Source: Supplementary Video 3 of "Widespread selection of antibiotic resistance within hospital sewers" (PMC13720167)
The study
The authors collect wastewater from Swedish hospitals and municipal treatment plants, test whether it favours antibiotic-resistant bacteria, and look for the compounds responsible. One part uses fluorescence microscopy of E. coli reporter strains to see how wastewater affects the cells.

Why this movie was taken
It belongs to a control set on membrane potential, alongside untreated cells, cells given the proton ionophore CCCP, and a second wastewater sample (HWW2). The strain is E. coli RC1 (lacking minCDE) carrying plasmid pFX9, which expresses GFP-MinD (green) and MinE, induced with IPTG. MinD is a division-site regulator whose normal behaviour in the cell depends on an intact membrane potential. Cells were pelleted, resuspended in sterile-filtered wastewater HWW1 from the Sahlgrenska University Hospital with IPTG, and filmed after 30 min. Single panel, 100x oil objective; 9 frames, one every 15 s for 2 min according to the methods. No clock or scale bar is visible.

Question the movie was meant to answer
How is GFP-MinD distributed in the cells over time during exposure to this wastewater, and what does that indicate about membrane potential?

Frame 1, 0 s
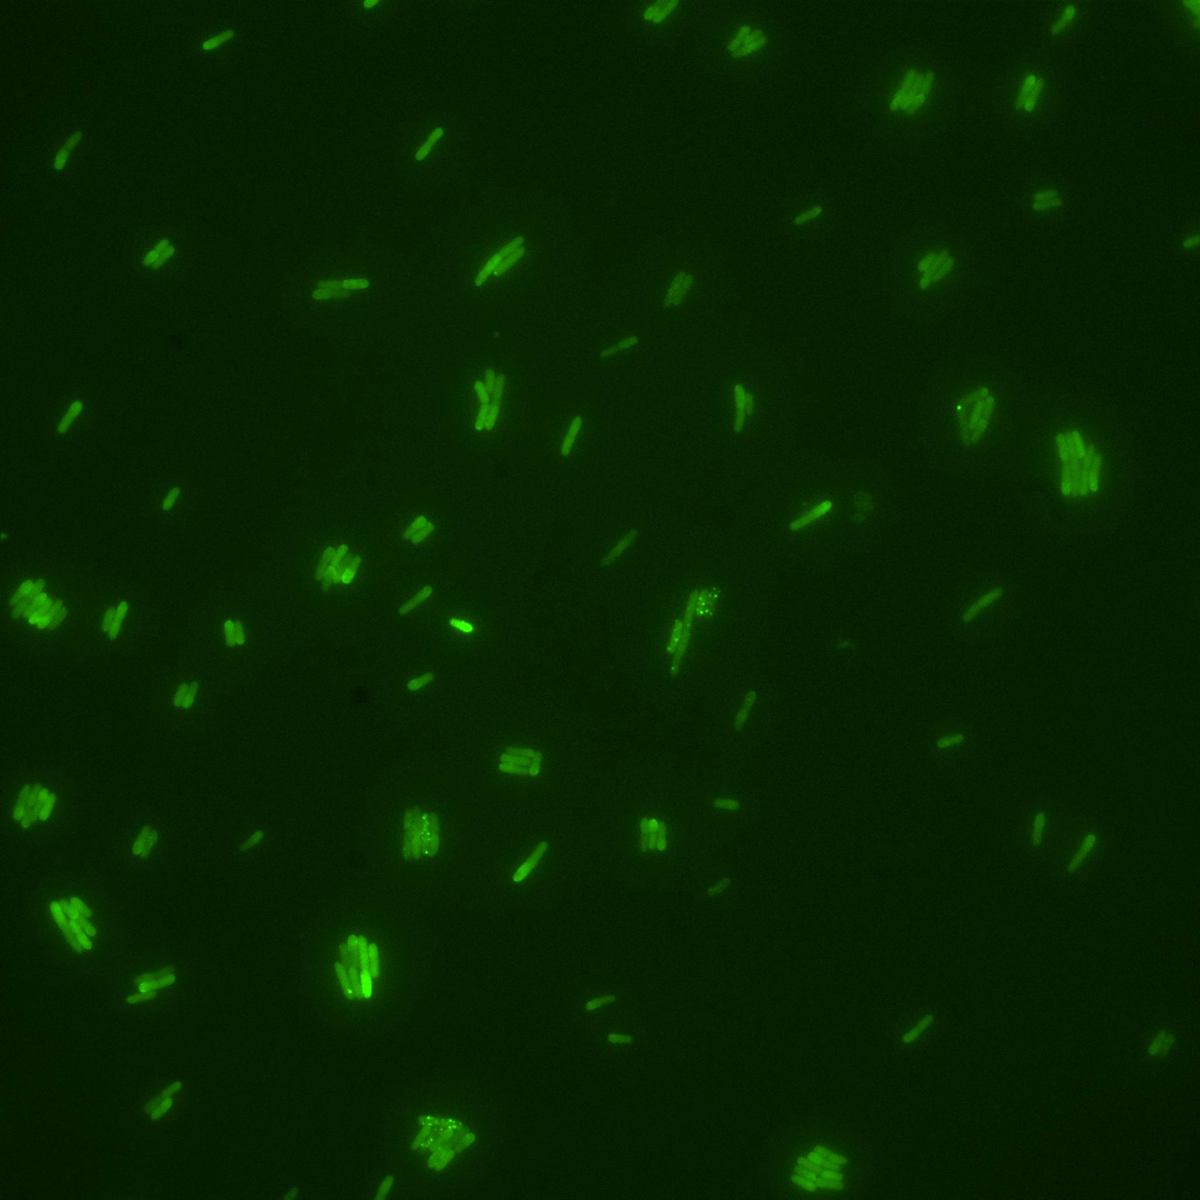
These are E. coli cells lacking their own minCDE, so the Min activity seen here comes from plasmid-made GFP-MinD and MinE. In work on healthy E. coli, ATP-bound MinD dimers insert a C-terminal amphipathic helix into the inner membrane near one pole. MinE then stimulates ATP hydrolysis and releases MinD, which rebinds at the other pole, giving a pole-to-pole oscillation lasting tens of seconds to a minute or more. MinC, the partner that carries inhibition to FtsZ, is absent, so the pattern serves here purely as a readout. Membrane potential strengthens MinD's membrane binding, and CCCP is known to stop the oscillation (PMC3793866). The test is whether wastewater HWW1 does the same.

After about 30 min of exposure, most isolated rods (17 of 25) carry clearly more GFP-MinD toward one end, so MinD probably still binds their membrane asymmetrically. The rest are more symmetric, among them a long, faint rod with MinD gathered at midcell. A few cells, mostly within clusters, hold scattered puncta, possibly from depolarisation, aggregated protein or damage; untreated cells in the companion movie include some like this, so puncta alone do not implicate wastewater. One short cell is so bright that its signal is clipped, probably through high plasmid expression. One frame cannot separate oscillation caught mid-swing from a static pattern; bright ends that switch poles would argue for an intact potential.

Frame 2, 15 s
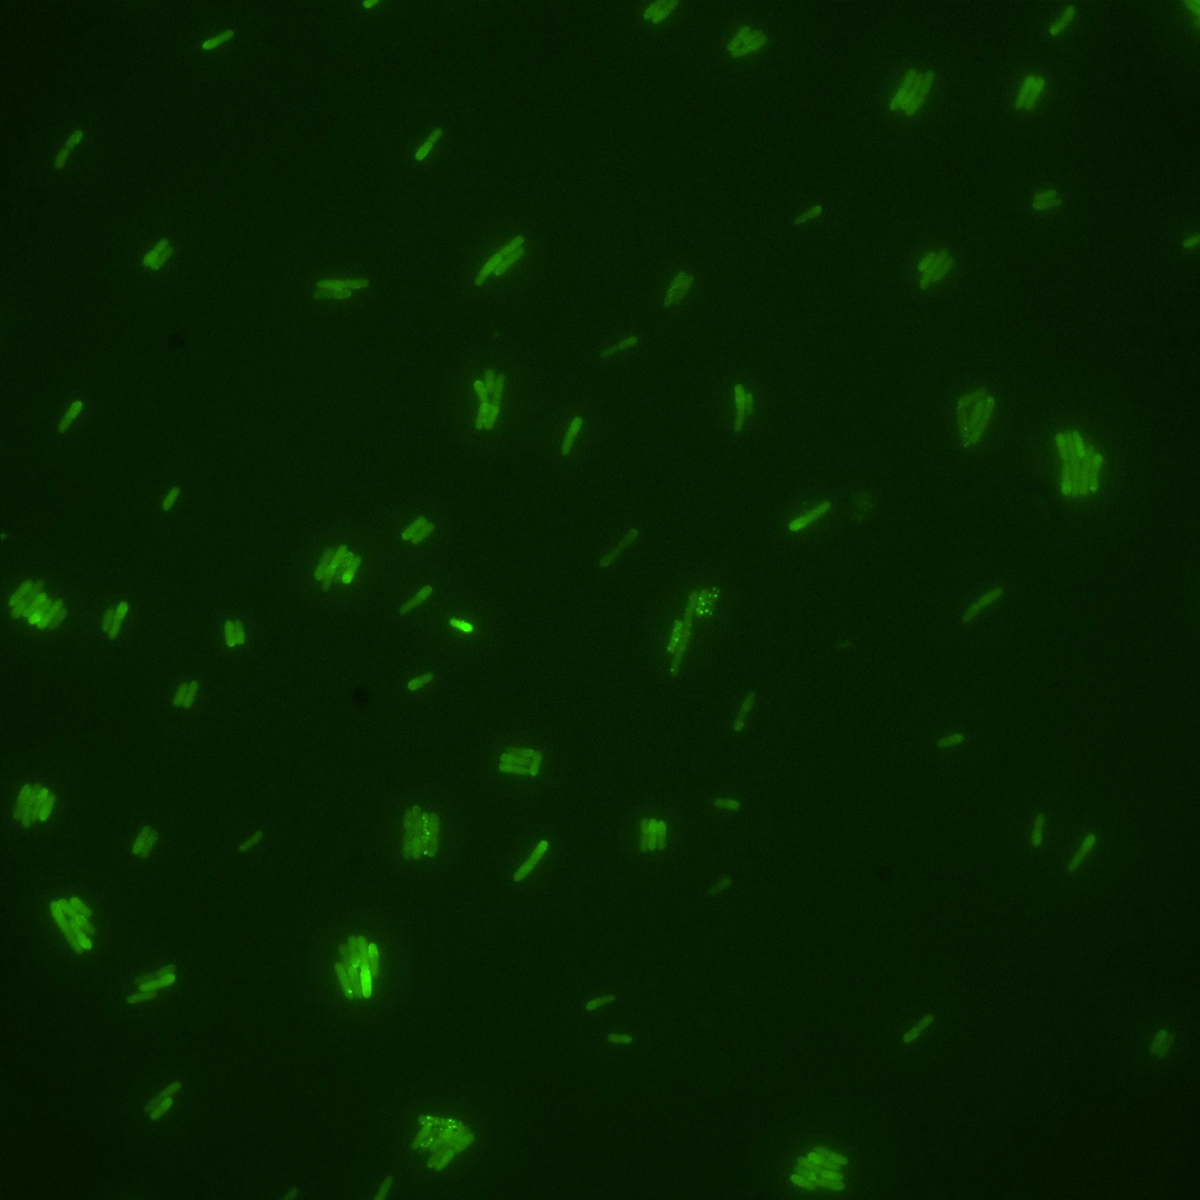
MinD is moving from pole to pole in a good number of these cells, so the uneven patterns at 0 s were, at least in part, oscillations caught mid-swing. At least five of 25 isolated rods now carry their GFP-MinD cap at the opposite end, and some cells within pairs and clusters have done the same. In the long, faint rod MinD has left midcell and filled both ends, which resembles the multi-zone oscillation known in elongated E. coli. Signal has fallen by about 14% throughout the field, probably by photobleaching, whereas the swings move signal between zones of one cell, so they are redistribution. MinE is probably stripping MinD-ATP from one zone, with MinD exchanging nucleotide in the cytoplasm and rebinding in another. This requires ATP and a membrane that still holds MinD, which argues against a CCCP-like collapse of potential in these cells, though not against partial depolarisation.

Other rods keep the same brighter end or stay nearly even; two time points cannot tell stalled cells from slow or full-cycle ones. The densely punctate cells show little rearrangement, so they look like a separate, non-oscillating minority, perhaps damaged or holding aggregates. A single bright focus at the edge of a cluster behaves differently: it has faded to a weak spot while a faint one appears toward the opposite end of what is probably the same cell.

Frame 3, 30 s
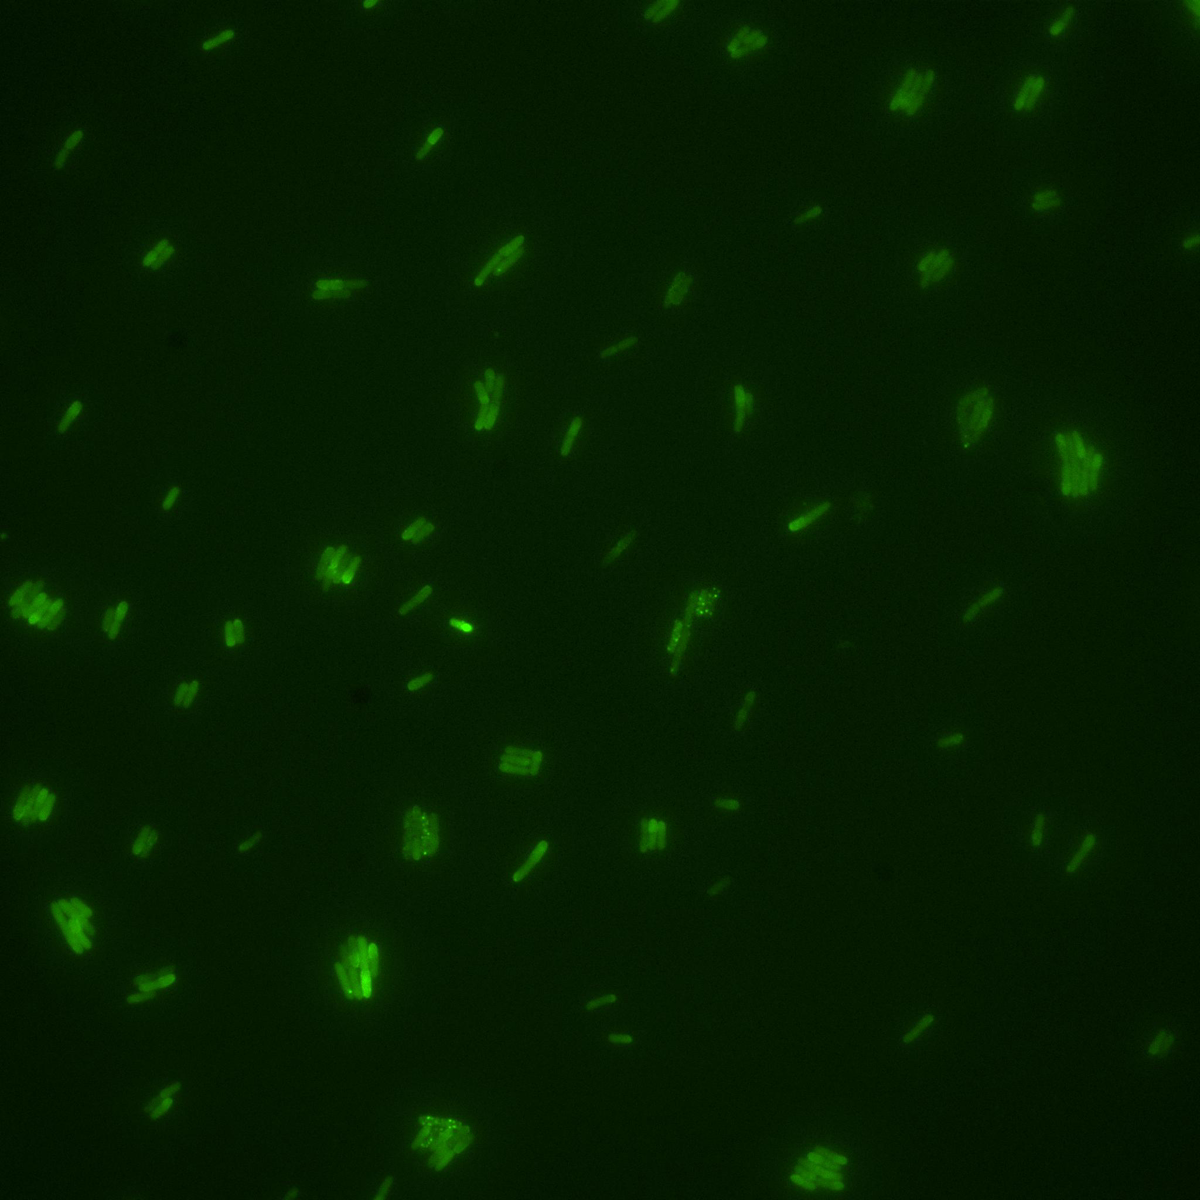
MinD keeps redistributing between zones. At least four of 25 isolated rods have moved their GFP-MinD cap to the opposite end since 15 s. In the long, faint rod, MinD has left both ends and gathered at midcell again, as at 0 s. That return supports a multi-zone oscillation, in which MinD alternates between the two poles and the centre, so here a midcell band need not mean failure.

Probably MinE is still driving membrane release, and MinD-ATP is rebinding in the zone where MinE is sparse. Such ordered relocation again argues against a CCCP-like collapse in these cells. Crowding does not prevent it, since MinD also shifts within most clusters.

The very bright short cell shows no swing. It was already brighter on one side at 0 s, and that contrast seems to grow only because its clipped bright side fades less on the image than its dim side.

The densely punctate cells keep their foci in place, which favours stable clusters or aggregates, though the images cannot say whether depolarisation caused them. In the cluster whose edge focus faded at 15 s, MinD now forms a bright spot at the far end, so that focus is probably a compact polar cap of an oscillating cell.

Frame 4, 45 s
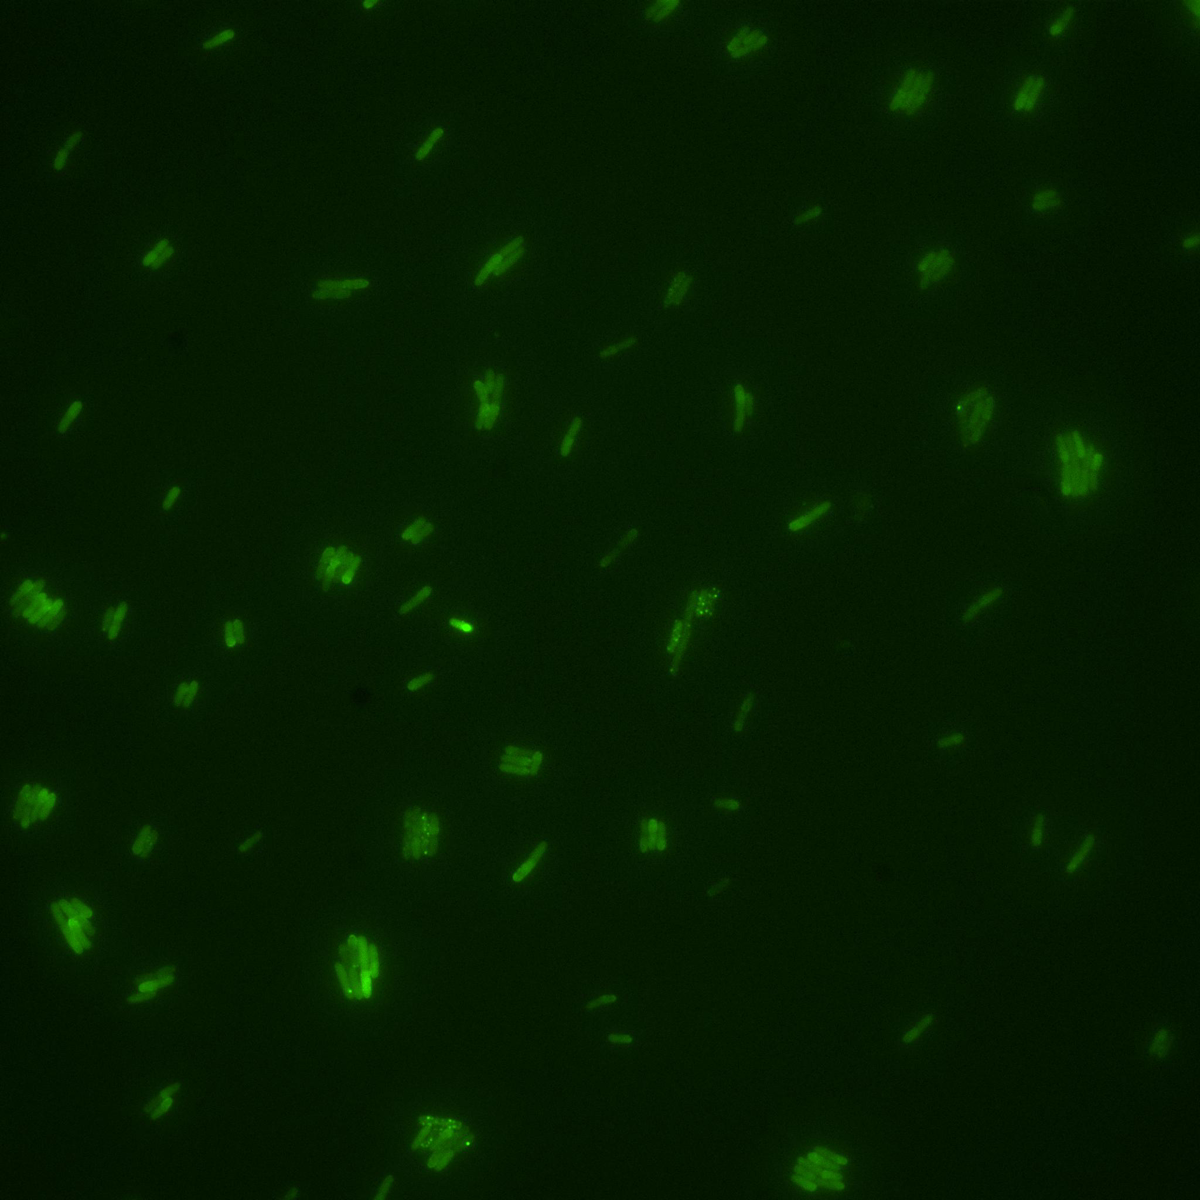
MinD is completing further swings, and the long, faint rod gives the clearest case: GFP-MinD that had gathered at midcell has left it and refilled both ends. This rod has now shown centre, ends, centre, ends at successive 15 s steps, which supports the multi-zone oscillation over MinD stuck at the centre. The pattern repeats about every 30 s, though a faster cycle could look the same at this sampling. Several other rods, both isolated and in small groups, now carry their brighter zone at the opposite end. MinE is probably still releasing MinD, with MinD-ATP rebinding where MinE is sparse. Repeated, directed relocation implies usable ATP and a membrane that still recruits MinD, so these cells do not show a CCCP-like collapse.

MinD also shifts within most clusters, although overlapping cells hide many single swings. The very bright short cell remains unchanged apart from fading.

The densest punctate cells keep their foci in place. The edge focus that had moved to the far end of its cluster is back where it shone at 0 s, as expected of a compact polar cap that alternates between ends. A bright new focus appears in a smooth cell at the edge of another cluster and may be a similar brief concentration of MinD; drifting aggregates explain such returns less well.

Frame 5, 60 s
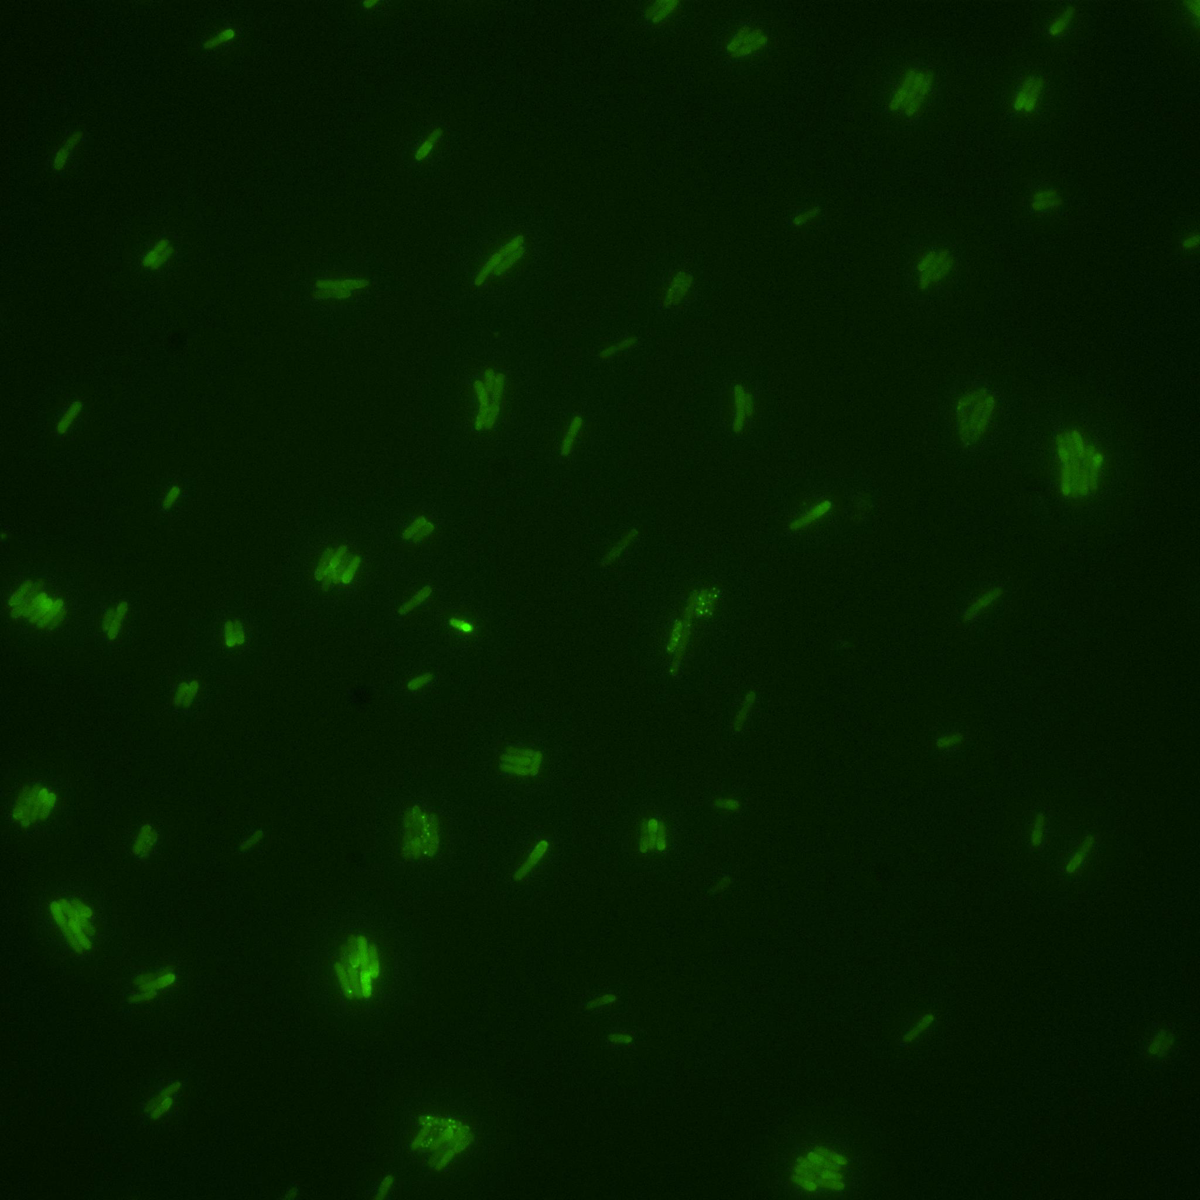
MinD is still cycling, and more rods are caught swapping ends than in the earlier steps: at least eight of 25 isolated rods have moved their brighter zone to the opposite end since 45 s, as has the middle cell of a small group. The long, faint rod breaks its strict alternation; its MinD has only partly drawn back from the ends and is now spread almost evenly, probably a moment between zones. Its cycle is therefore not exactly 30 s, and 15 s sampling cannot exclude a faster one. Probably MinE keeps clearing the occupied membrane while MinD-ATP rebinds elsewhere, so these cells have kept both ATP supply and MinD's membrane affinity, unlike a CCCP-like collapse.

MinD has also shifted within most clusters. The very bright short cell alone among isolated rods shows neither a swing nor a change of zone.

The focus new at 45 s has gone from its cluster edge, and the alternating focus in the other cluster has dimmed without vanishing. The densest punctate cells keep theirs in place. The returning foci therefore behave like oscillating MinD, while the fixed ones behave like stable assemblies, so the two should not be read as one kind of structure.

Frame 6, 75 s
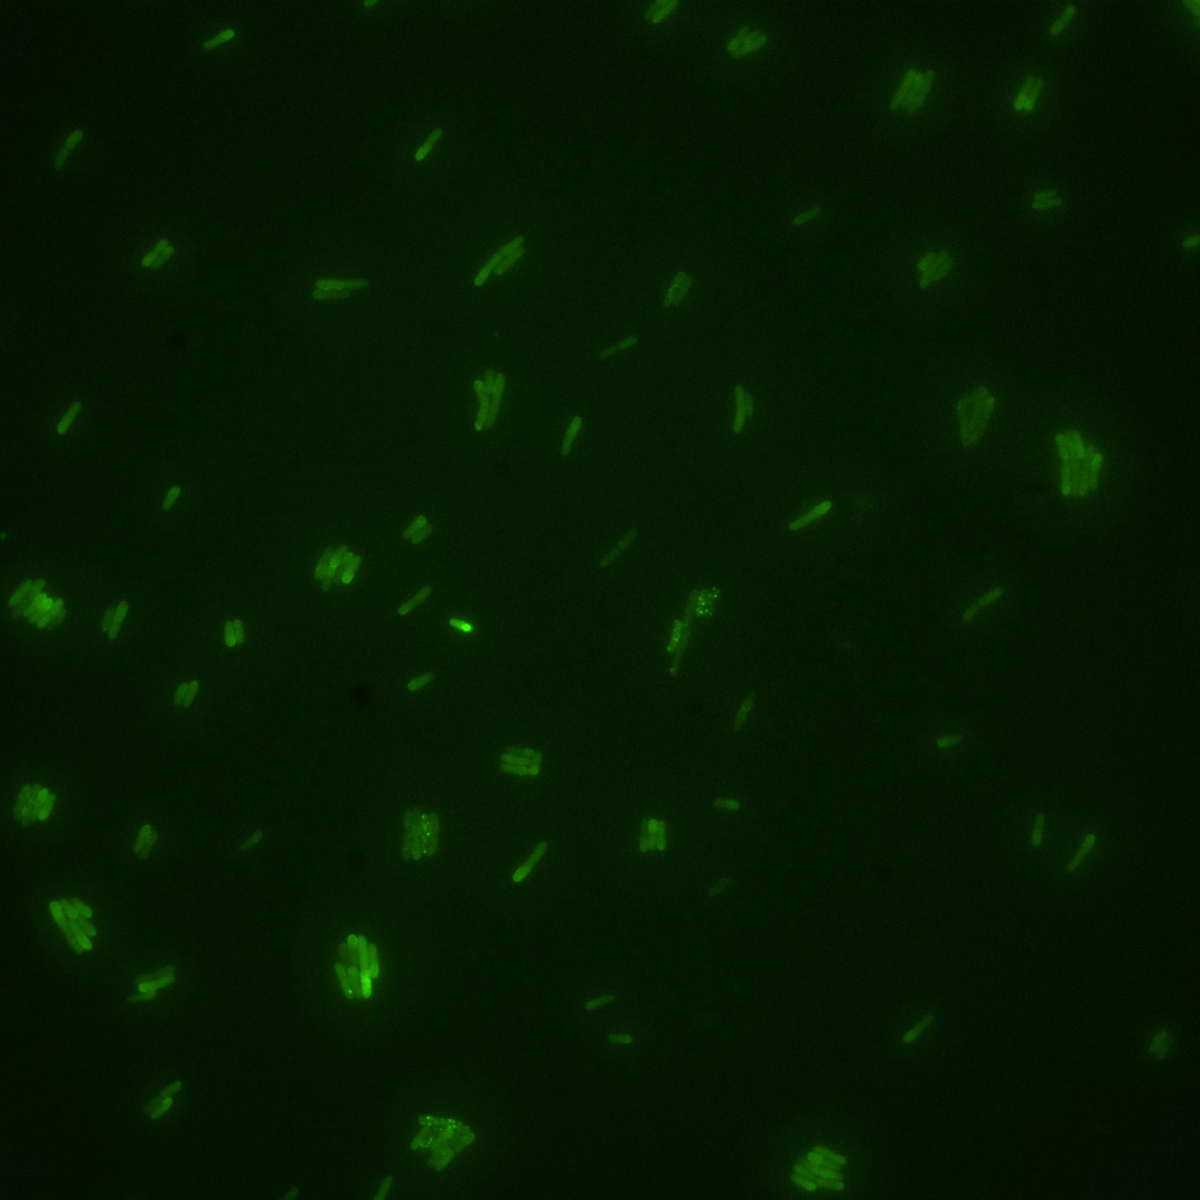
MinD is still swinging between poles. At least six of 25 isolated rods have sent their GFP-MinD cap from one end to the other, and the middle cell of a small three-cell group, which had switched by 60 s, has now switched back. Individual cells can therefore reverse within 15 s, while others hold one end across several frames; sparse sampling cannot turn either into a firm period. A second faint, fairly long rod now has MinD gathered at midcell, another probable multi-zone pattern, while the long, faint rod described earlier stays nearly even.

Crowded cells are cycling too, with MinD shifting inside most clusters. Where a cell that was brighter toward one end now has MinD at both, it is probably caught at handover, as MinE clears the old pole and released MinD-ATP rebinds at the new one; a two-ended multi-zone pattern is also possible. Crowding therefore does not stop the oscillation, and these cells again argue against a CCCP-like collapse of potential.

The very bright short cell still shows no exchange, so it is probably stalled, perhaps from excess GFP-MinD. The densest punctate cells retain their foci in place and show no polar exchange.

